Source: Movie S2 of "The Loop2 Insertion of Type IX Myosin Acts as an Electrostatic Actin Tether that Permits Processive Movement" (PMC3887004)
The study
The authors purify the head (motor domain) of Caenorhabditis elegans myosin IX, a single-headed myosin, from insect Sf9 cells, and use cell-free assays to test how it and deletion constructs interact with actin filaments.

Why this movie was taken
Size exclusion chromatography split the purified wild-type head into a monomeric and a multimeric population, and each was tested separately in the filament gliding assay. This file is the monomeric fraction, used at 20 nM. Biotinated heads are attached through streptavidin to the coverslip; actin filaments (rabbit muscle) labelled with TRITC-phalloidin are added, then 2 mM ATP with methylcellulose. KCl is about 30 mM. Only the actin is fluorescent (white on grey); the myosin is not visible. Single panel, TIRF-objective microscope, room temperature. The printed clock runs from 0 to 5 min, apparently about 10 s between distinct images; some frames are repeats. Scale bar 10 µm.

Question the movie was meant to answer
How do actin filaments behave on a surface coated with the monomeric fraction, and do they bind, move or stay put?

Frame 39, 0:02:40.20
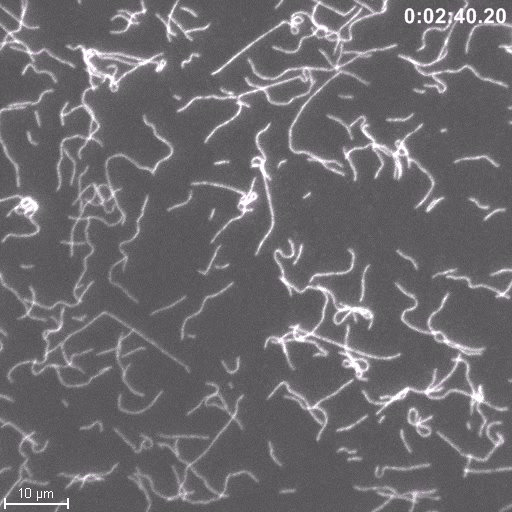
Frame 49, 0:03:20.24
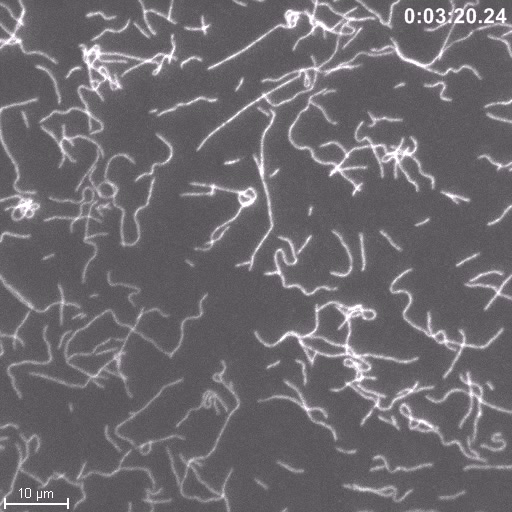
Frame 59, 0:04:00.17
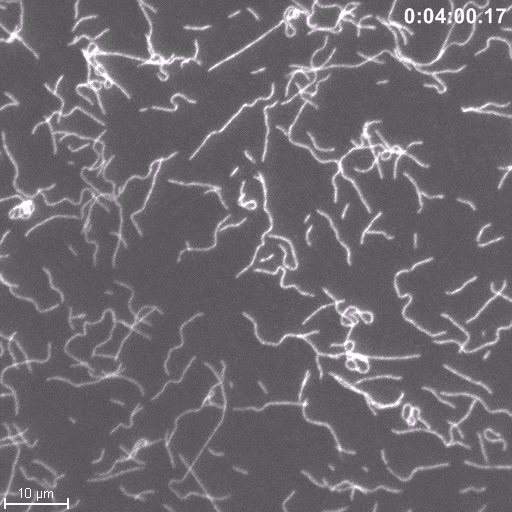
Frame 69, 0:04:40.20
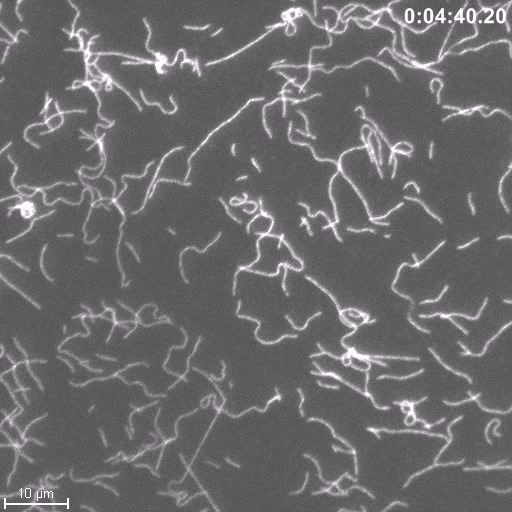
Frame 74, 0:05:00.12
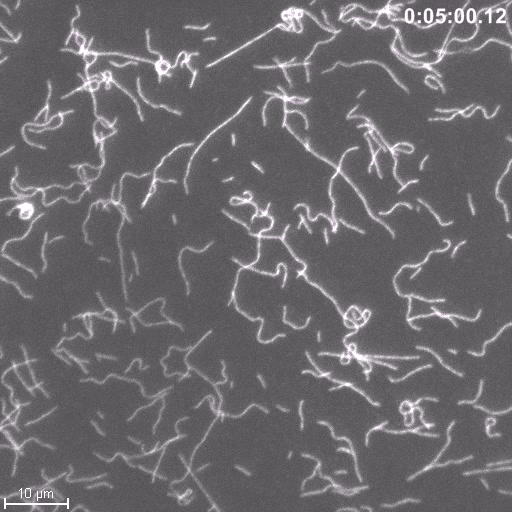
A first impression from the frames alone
A bright node stays fixed for about two minutes while filaments slide through it. Frames: from about 3:00 to 5:00 a multi-armed junction keeps its position. Its arms change in number and shape, from a star of about six arms near 3:30 to an X of about four at 5:00. From 4:40 to 5:00 the long diagonal filament advances about 2.3 µm (note 8) without carrying the node along. A plain crossing of two gliding filaments normally moves unless both keep exactly to their old tracks. Inference: a local attachment site may gather filaments and let them pass, like a sliding guide, or each tail may be strictly confined to its leader's path by densely spaced heads. An earlier junction above the centre also holds its place from 0:00 to about 1:30.

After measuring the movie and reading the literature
Fixed actin junction is sliding filaments crossing
A bright star-shaped junction that seems to hold actin filaments in place for two minutes is most simply the spot where three long filaments, each sliding roughly along its own path on the motor-coated glass, happen to cross.

Actin filaments sliding over surface-bound myosin IX heads form crossings and tangles. The first reader saw one bright star keep its place from about 3:00 to 5:00 while its arms changed, and suggested a local guide or strict confinement of each filament to its own path.

What cannot be tested comes first: heads are unlabelled and the actin carries no marks, so no cause is seen directly.

The junction is real. No filament lies within 8 px of the site until 140 s, apart from one 5 px away at 120 s. Tips arrive at 150-170 s, and in all 14 images from 170 to 300 s a branch point lies within 4.4 px of one position. Five arms become four; six were not found. Over 60 s the branch point shifts by a median of 3.5 px, about 0.6 µm, so it is held in place only loosely.

Filaments slide through it. All three ends that I followed moved, at about 85, 105 and 100 nm/s. When the third filament leaves, brightness falls from about 9,500 to about 7,000 units, as overlap predicts.

Is a special anchor needed? With matched tolerance, newly occupied points stay occupied for at least 120 s in 35.3% of 2,671 cases, so two independent strands predict 12.5%. Two of 15 new four-armed crossings, 13.3%, lasted that long, this node among them. Other four-armed crossings shift by a median of 3.9 px in 60 s, and the arms near the node shift sideways as often as filaments in the field, 31.9% against 33.9%. This node is not unusually stable. With 15 crossings, a modest excess could be missed.

Measurements that went the other way: the arms shifted 3-5 px while the node looked fixed, so strict confinement is wrong; 60 s overlap is slightly higher at the node, 0.559 against 0.524; and an earlier unmatched test gave an apparent excess. Long-lived crossings of 60 s or more also occur in S3 (1 of 4) and S4 (8 of 15), and in S5 (3 of 12 for 120 s or more), where many filaments barely move.

The source paper uses this movie to show that monomers glide; the text and figures opened do not mention nodes. That a gliding filament roughly follows its leading tip is known, and a long-lived crossing follows (inference).

Verdict: the observation holds. Loose track-following is enough; a guide is unsupported but not excluded. Labelled heads and sparsely marked actin would decide.

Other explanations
1. Sticky or head-rich guide. For: arms shift 3-5 px while the node looks fixed; three filaments use one spot; a second site kept its place for about 110 s. Against: no excess lifetime or position stability over matched controls, and brightness falls when the third filament leaves, with no residual body (unlabelled heads would not show). Untested directly. About 0.07.
2. Filaments linked to one another by myosin IX or streptavidin. For: they share a short segment and bend there at 240-270 s. Against: all three followed ends keep moving in different directions without visible stall. About 0.04.
3. Filaments at the node do not slide. Against: 3 of 3 ends move. Under 0.01.
4. Imaging artefact. Repeats merged, 0.6% saturated pixels. Registration gave 3.5 px cumulative x offset in 5 min, biased by gliding, and cannot create the node. About 0.01.

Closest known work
PMC8866476 (opened, passages) is nearest: microtubules gliding on kinesin; gives the theory that a filament's shape freezes once its leading tip binds a motor, and reports that simulated filaments follow their leading tips, with the section behind the tip still fluctuating. Same: body follows tip, imperfectly. Differs: simulation, microtubules, no crossings in the passages read. What is left here: one example of such tracks crossing on myosin IX, nothing new in principle.
PMC5489493 (opened, passages): dense actin on myosin, weak binary collisions. Differs: high density, alignment.
PMC12056559 (abstract only): simulated filaments pinned at one end. Differs: no pinning shown here.
PMC3887004 (source, opened): gliding only.

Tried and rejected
The first junction count allowed no gaps, was dominated by noisy branches, and lost this node at 260 s; replaced by four-arm births with one-image gaps. That comparison used 5 px for crossings but 2.5 px for strands and gave an apparent excess; the matched test removed it. The first coordinate for the earlier junction was wrong and was redone. Displacements in a check are limited to filaments still within 8 px, so large jumps are left out for crossings and strands alike. Not possible in this file: marks on filaments, imaging of heads, different head densities. Searches found no report of such nodes; the index is partial.

